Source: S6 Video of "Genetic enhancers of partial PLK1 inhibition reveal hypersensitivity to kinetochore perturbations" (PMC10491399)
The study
PLK1 is a kinase needed for cell division. The authors ran genome-wide CRISPR screens for genes whose loss changes how cells respond to low doses of PLK1 inhibitors, then followed up selected genes, including SKA1 (a component of the outer kinetochore SKA complex), by depletion and imaging.

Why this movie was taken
It is one of a set of live recordings comparing control and depleted cells, with or without inhibitor. This one shows a human hTERT RPE-1 cell treated with SKA1 siRNA and the PLK1 inhibitor BI2536 at its IC30 for proliferation (5 nM); filming was 72 h after the first transfection and start of the drug. H2B-GFP (green) marks chromatin; α-Tubulin-mRFP (magenta) marks microtubules and tubulin. Single panel, spinning-disc confocal, 40x oil objective, one image every 5.5 min. The printed clock runs from -33.0 to 885.5 min; zero is nuclear envelope breakdown, scored as tubulin entering the nuclear area. No scale bar is visible in the frames seen.

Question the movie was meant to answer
How do the chromosomes and microtubules of a cell with this combined treatment behave over time, and does its division proceed, and with what timing?

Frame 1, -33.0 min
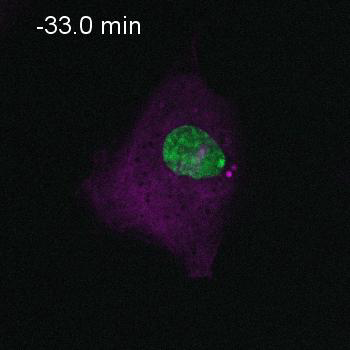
This is a single RPE-1 cell shortly before mitosis, still in late G2 or perhaps early prophase. Its envelope still separates the genome from the cytoplasm, because α-tubulin-mRFP fills the spread, angular cell body but is largely kept out of the nucleus. H2B-GFP shows mottled chromatin with no separate chromosomes yet, and a dense clump at the nuclear edge is probably heterochromatin, perhaps the inactive X of this female line. The faint tubulin patch over the nucleus is probably the still-paired centrosomes lying above or below it, although a fold in the envelope could look similar. Two brighter tubulin spots just outside the nucleus show no asters, so they are more likely mRFP aggregates than centrosomes.

Normally, PLK1 helps centrosomes mature and separate into a bipolar spindle and promotes stable kinetochore attachment. The SKA complex, with Ndc80, helps kinetochores hold on to microtubule ends, including shrinking ones. Unattached kinetochores keep the spindle checkpoint on and block APC/C-driven anaphase. RPE-1 cells usually complete this within roughly half an hour to an hour.

Here SKA1 is depleted and PLK1 partly inhibited, so both supports for attachment should be weakened. The test is whether this cell can align its chromosomes and satisfy the checkpoint, and how long that takes.

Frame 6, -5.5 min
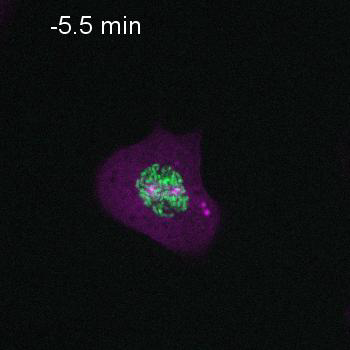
The cell has gone through prophase and is about to lose its nuclear envelope. Its chromatin stays mottled until about -22 min, then condenses into granules and, by -5.5 min, short separate H2B-GFP threads, presumably through CDK1 and condensin. Over the same interval the cell pulls in its long extensions and becomes more compact as adhesions are released, the start of mitotic rounding.

The centrosomes are maturing and separating. The faint tubulin patch over the nucleus brightens into one focus by about -16.5 min, resolves into two by -11 min, and these are about twice as far apart by -5.5 min, so they are probably the centrosome pair lying above or below the nucleus. The two outside spots, which keep their spacing and grow no asters, are probably aggregates.

In other cells, PLK1 inhibition can block this separation (PMC5701047), which Eg5 normally drives. So enough PLK1 activity probably remains here for it. Kinetochore attachment, where SKA1 acts, is not yet tested.

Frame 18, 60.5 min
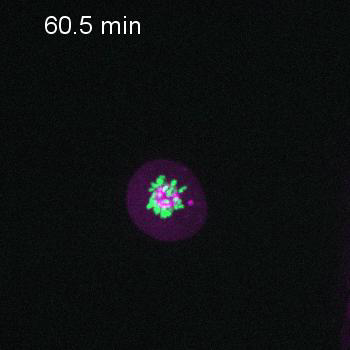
The cell has entered mitosis, briefly builds what looks like a short spindle, and then loses that order, so it is still in prometaphase an hour after envelope breakdown. As the envelope fails, its two tubulin foci draw back together: they are over a third closer at 0 min than at -5.5 min and merge into one compact mass by 5.5 min. By 16.5 min the chromosomes form a rosette, arms outward, around it.

From about 22 to 55 min the microtubule mass elongates, bulging past the chromosomes at one or both ends around 33 to 49.5 min, while the chromosomes gather into a ragged band across it. This crosswise order suggests a short bipolar spindle with a rough plate, although no pole markers are imaged. By 60.5 min both the microtubule mass and the chromosome group have become rounder. The poles may have collapsed toward a near-monopolar array, or the spindle may have tilted end-on. In other work, RPE-1 cells given BI2536 often align their chromosomes and then fail to hold them (PMC6599003); weak grip after SKA1 loss could add to this here.

The checkpoint is probably still on, though no checkpoint marker is imaged. Rounding is nearly complete by about 38.5 min, and the chromosomes look shorter and thicker, as expected when CDK1 and condensin stay active. An outside tubulin spot persists without an aster.

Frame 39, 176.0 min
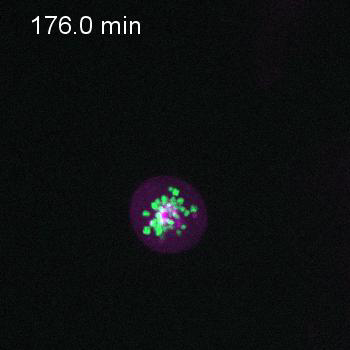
The cell is still arrested in prometaphase almost three hours after envelope breakdown, several times longer than a normal RPE-1 mitosis. It stays round, its chromatin stays condensed, and no plate or anaphase appears, so CDK1-cyclin B activity probably remains high because unattached kinetochores keep the checkpoint signalling.

The chromosomes are losing order. Until about 77 min they mostly surround the central microtubules; from 99 min a few lie outside the cluster, at changing positions, and by 176 min many are scattered. Weak kinetochore grip after SKA1 loss, with arms pushed outward by microtubules and chromokinesins, could explain this. The chromosomes have also shortened to compact dots, some paired. The pairs may be sister chromatids with resolved arms; separation by cohesion fatigue, reported in other SKA-depleted cells, cannot be judged here.

The microtubule mass becomes smaller and more broken up, with one main focus at 176 min. No two-pole spindle is evident, although poles outside the focal plane could be missed.

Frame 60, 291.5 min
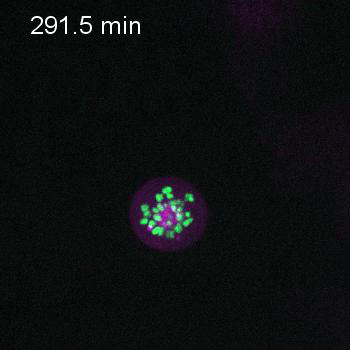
The cell remains locked in prometaphase nearly five hours after envelope breakdown. It stays round and its chromosomes stay compact and separate, with no anaphase and no decondensation or respreading that would signal mitotic slippage. CDK1-cyclin B activity therefore probably remains above the exit threshold, most likely through persistent checkpoint signalling.

The arrest is dynamic: chromosomes keep changing places around the microtubules, and outliers appear at different sites, without progress toward a plate. By 291.5 min many form a loose, uneven ring around a more diffuse central tubulin mass. Microtubules evidently still organise them, but weak end-on attachment after SKA1 loss, with pole-directed pulling and arm ejection unbalanced, would prevent lasting alignment. The ring fits a near-monopolar array; an end-on bipolar spindle is possible, though the ever-changing scatter makes an ordered plate unlikely.

A tubulin spot repeatedly seen at the cluster's edge has no visible aster, so it is probably an aggregate, though a small detached pole is possible. Paired chromatin bodies persist, but sister cohesion still cannot be judged.

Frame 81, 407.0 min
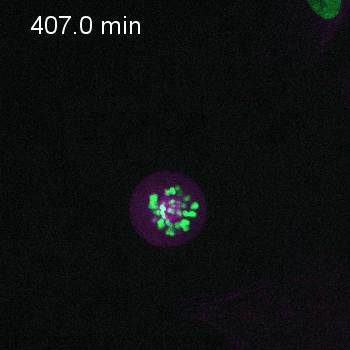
The cell is still held in prometaphase almost seven hours after envelope breakdown, with no plate, anaphase or slippage. It stays round and its chromosomes stay compact, unlike the smooth, mottled nucleus of an interphase neighbour that enters the field. CDK1-cyclin B activity is therefore probably still above the exit threshold; any slow cyclin B loss has not yet ended the arrest.

The chromosomes keep reshuffling without net progress. They form a scattered group at 330 min, an open-sided cup at 352 min and a fuller ring by 368.5 min, which loosens again. At 407 min chromosomes both surround and overlie the patchy microtubule mass. This changing shell favours a near-monopolar array that turns or remodels over an end-on plate, although no single aster is resolved. Microtubules probably still engage chromosomes, but without stable opposing attachments. Several bodies show as side-by-side doublets at 352 to 357.5 min, which suggests that many sisters are still held together, although neighbouring chromosomes could also look like this.

A tubulin spot remains at the cluster's edge until 346.5 min and is seen again from 374 to 390.5 min, with only a faint patch at 407 min. It shows no aster, so an aggregate drifting through the focal plane remains the likelier reading.

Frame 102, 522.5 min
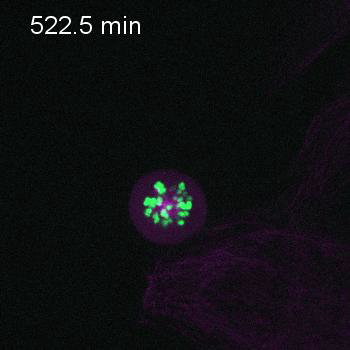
The cell is still arrested in prometaphase 8.7 h after envelope breakdown, with no lasting plate, anaphase or slippage. It stays round and its chromosomes remain compact, so CDK1-cyclin B activity is probably still above the exit threshold.

Attachments still fail to hold every chromosome. One lies apart from the group from 473 min, reaches more than four-fifths of the way from the cell centre to the cortex by 484 to 489.5 min, then dims and is gone at 500.5 min, probably because it leaves the focal plane. An outlier sits somewhat closer in from 506 to 517 min, and none is so isolated at 522.5 min. Because of the gap, this need not be the same chromosome, so recapture by microtubules is only possible. The group flattens around a wider tubulin mass at 506 min, then by 522.5 min surrounds a more compact focus with gaps between clusters. That brief broadening could be a tilted or transiently bipolar array, but it yields no alignment.

Small tubulin spots are seen at the cluster's edge through most of 418 to 506 min, two at once from 429 to 440 min. They fit the pair of probable aggregates seen before mitosis, moving in and out of focus. Meanwhile, a flat neighbour spreads closer with long interphase microtubules, which the arrested cell lacks.

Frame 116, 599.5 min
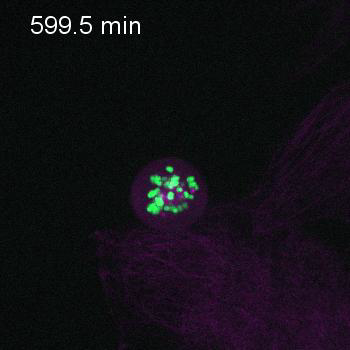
The cell is still arrested in prometaphase ten hours after envelope breakdown, with no plate, anaphase or slippage. It stays round with compact chromosomes, so cyclin B-CDK1 activity probably remains above the exit threshold.

Its microtubules still organise the chromosomes, but only for short periods. Between 533.5 and 561 min chromosomes radiate around a central tubulin mass, most clearly at 544.5 to 550 min, as expected for a near-monopolar array. By 588.5 min they lie in uneven groups with tubulin between them, and by 599.5 min they form a looser shell around fainter, patchier tubulin. This grouping is too irregular and brief to be anaphase. The tubulin signal in the array has fallen to about half its first-hour level, but the cytoplasmic signal has also dropped by about a third, so bleaching probably explains much of this and loss of microtubules only part. One chromosome sits apart from the group from 566.5 min onward, probably without a stable bipolar attachment.

A tubulin spot is seen at the cluster's edge in most frames from 544.5 min, without a clear aster. Meanwhile, the flat neighbour spreads up to and perhaps beneath the rounded cell, which shifts slightly away, possibly nudged because its adhesion is weak.

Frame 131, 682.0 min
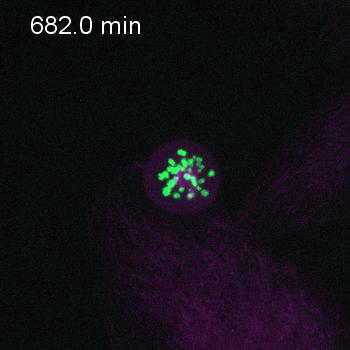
The cell is still arrested in prometaphase 11.4 h after envelope breakdown, with no plate, anaphase or slippage. It stays round and its chromosomes stay compact, so cyclin B-CDK1 activity is probably still above the exit threshold.

Its microtubules keep rearranging the chromosomes. The loose shell becomes a tighter, irregular cluster around 627 min, loosens, gathers again by 654.5 min, then opens into a starburst by 682 min. Chromosomes now lie along spokes around patchy central tubulin, as they did near 544.5 min, which again fits a near-monopolar array, although no single focus is resolved within it. Pole-directed pulling and outward arm ejection probably set these distances, without opposing attachments to align the chromosomes. Some bodies look small, which could mean separated sister chromatids, but tilt or focus could explain this too.

Two tubulin spots without asters lie at the cluster's edge together in several frames from 605 to 665.5 min, recalling the probable aggregate pair seen before mitosis. One appears to overlap a chromosome by 682 min, so a minor microtubule focus there cannot be excluded. The flat neighbour's microtubules blur, probably because they lie below the focal plane.

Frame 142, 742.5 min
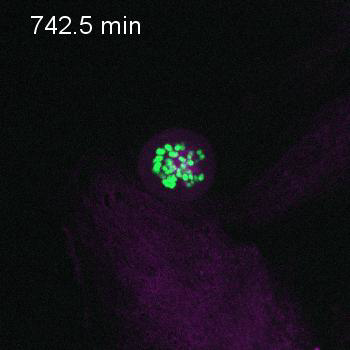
The cell is still arrested in prometaphase 12.4 h after envelope breakdown, with no plate, anaphase or slippage. It stays round with compact chromosomes, so cyclin B-CDK1 activity probably remains above the exit threshold.

The starburst does not mature into a spindle. Chromosomes fill its centre by 693 to 704 min, and by 742.5 min the larger bodies form a crescent along one side, with smaller, dimmer ones among patchy tubulin opposite. This lopsided shell fits a near-monopolar array that has tilted or drifted off-centre. The size difference persists across these frames, so some sisters may have separated, but depth within the cell could also produce it.

The edge tubulin spot stands clear of chromosomes at 687.5 min, overlaps one again at 693 min, is separate from 698.5 min, and stays visible in most frames to 737 min before fading by 742.5 min. It never shows an aster, so these overlaps probably come from chromosomes passing an aggregate. Meanwhile, the neighbour's edge ruffles and advances past the arrested cell, confirming that its own motility continues.

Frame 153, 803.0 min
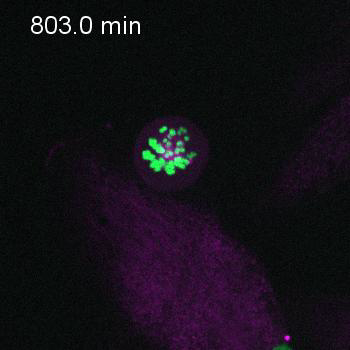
The cell is still arrested in prometaphase 13.4 h after envelope breakdown, with no plate, anaphase or slippage. It stays round and smooth-edged with compact chromosomes, so cyclin B-CDK1 activity probably remains above the exit threshold, and it shows no blebbing or fragmentation that would signal death.

The microtubule array still organises the chromosomes without aligning them. They surround a central tubulin patch at 753.5 min, close around it by 770 min, and by 792 min small bodies mingle with the tubulin. By 803 min large bodies fan out along one side, with smaller ones at the centre and opposite. This fits a lopsided near-monopolar array.

The large bodies stay mostly on one side, so a lasting tilt in depth could explain the size difference. Some may also be clustered chromosomes. Separated sisters remain possible, but cohesion fatigue generally needs opposing spindle pulls, which a monopolar array would supply poorly.

The edge tubulin spot reappears at 753.5 and 764.5 min, still without an aster.

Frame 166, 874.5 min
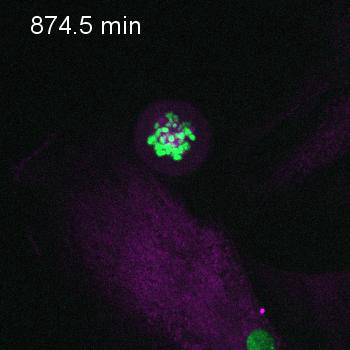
The cell is still arrested in prometaphase 14.6 h after envelope breakdown, with no anaphase, slippage or signs of death. It stays round with compact chromosomes, so cyclin B-CDK1 activity probably remains above the exit threshold.

Its chromosomes keep gaining and losing position. One two-lobed body sits apart, toward the cortex, from 808.5 to 836 min. At 841.5 min only a faint blur remains about as far out, so it probably drifts out of focus rather than being drawn back. Its lobes stay together while it is in view, so if they are sisters, this pair probably still has cohesion. Large bodies line up along one side at 825 min, but that row lies beside the tubulin rather than between two poles, and it breaks up. By 874.5 min an uneven shell surrounds patchy central tubulin, still fitting a near-monopolar array. That array remains well supplied with microtubules: its tubulin signal has risen by about a fifth since roughly 608 min while the cytoplasmic signal kept falling, although focus may contribute.

An edge tubulin spot is visible in most frames from 819.5 to 863.5 min, again without an aster. The neighbour keeps migrating, bringing its interphase nucleus further into view.

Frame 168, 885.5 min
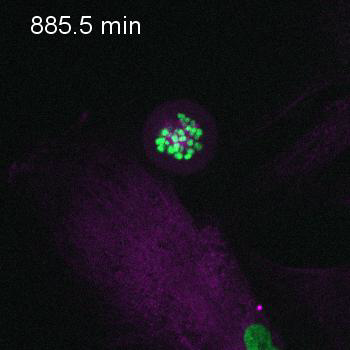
The cell ends the recording still arrested in prometaphase, 14.8 h after envelope breakdown, so this is a minimum duration and its fate is unknown. It remains round, with compact chromosomes and no anaphase, slippage or death, so cyclin B-CDK1 activity has probably stayed above the exit threshold throughout.

Its microtubules still rearrange chromosomes within minutes. The dense crescent loosens by 880 min and resolves into separate bodies of more similar size around patchy tubulin by 885.5 min, while a row of smaller ones reaches toward the cortex. Clustering and tilt therefore probably explain much of the earlier size difference, weakening the case for separated sisters.

The migrating neighbour carries a similar bright tubulin spot near its interphase nucleus, without a clear aster, supporting mRFP aggregates as the source of such spots.

Weak kinetochore attachment plus poor spindle bipolarity fits this arrest. In companion recordings from the same study, a cell with the inhibitor alone is in anaphase by 44 min and one with SKA1 siRNA alone by 66 min, so the combination is probably what matters, although one cell per treatment cannot show how typical this is.

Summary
Mitosis requires opposing microtubule arrays that hold sister kinetochores firmly. In other work, PLK1 promotes centrosome maturation and stable attachment, the SKA complex helps kinetochores grip microtubule ends, and unattached kinetochores keep the checkpoint on.

This RPE-1 cell starts with an intact nucleus at -33 min, condenses its chromatin from about -22 min, and separates two tubulin foci, probably its centrosomes, from -11 to -5.5 min. These foci draw back together at envelope breakdown, and the chromosomes form a rosette by 16.5 min. From about 22 to 55 min the microtubule mass elongates with a ragged band of chromosomes across it, probably a short bipolar spindle with a rough plate. That order is fading by 60.5 min, and by 176 min the chromosomes have scattered as compact bodies.

They then keep rearranging as rings, shells, starbursts (544.5 and 682 min) and crescents around patchy central tubulin, probably a near-monopolar array. The chromosome group widens by roughly a quarter over the first five hours, then stops spreading. At 885.5 min the cell is still round, with condensed chromosomes. Checkpoint signalling and cyclin B-CDK1 activity probably sustain this arrest, though neither was imaged.

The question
The cell enters mitosis but does not divide. Its chromosomes condense, briefly approach a plate, and then stay mobile around the microtubules without aligning again. Mitosis lasts at least 14.8 h. In companion recordings, chromosomes have separated by 49.5 min in an untreated control, 44 min with the inhibitor alone and 66 min with SKA1 siRNA alone.

The movie answers clearly for division and minimum timing: 5.5 to 60.5 min shows entry, a brief rough alignment and its loss, while 176, 522.5, 742.5 and 885.5 min show continued arrest. It answers only partly for spindle geometry, because poles are not marked and may lie out of focus, and not at all for final fate. The comparison suggests that the combination blocks division where neither treatment alone does, but one cell per treatment cannot show how typical this is.

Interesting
1. The cell separates its probable centrosomes, loses that separation at envelope breakdown, regains a short elongated array with chromosomes across it (22 to 55 min), and then loses it. Keeping the spindle bipolar and the plate aligned, rather than first forming them, may be what fails; RPE-1 cells given BI2536 often reach a plate and then scatter (PMC6599003). Confidence is moderate for the brief spindle and low for pole collapse, since tilting end-on could look alike. Pericentrin or centrin imaging in full z-stacks, with each single treatment, would test this.

2. Isolated chromosomes repeatedly appear near the cortex (473 to 495 min; 808.5 to 836 min), but both dim or vanish while still far out, so they probably leave focus and recapture is not shown. Confidence is high for mobility and low for recapture. Fast 3D kinetochore tracking, with dynein or CENP-E inhibition, would show whether microtubules draw such chromosomes back.

3. The chromosomes become compact bodies by 176 min and remain so for nearly 12 h, without visible slippage or death. Cyclin B loss may be unusually slow. Some sisters may have separated, as reported after long arrests in other SKA-depleted cells (PMC4821802), yet doublets at 352 to 357.5 min and a two-lobed body at 808.5 to 836 min suggest that some pairs stay joined. Confidence is high for persistent arrest, moderate for slow cyclin loss and low for separation. Cyclin B1 reporters, MPS1 inhibition, chromosome spreads and longer filming would test these.

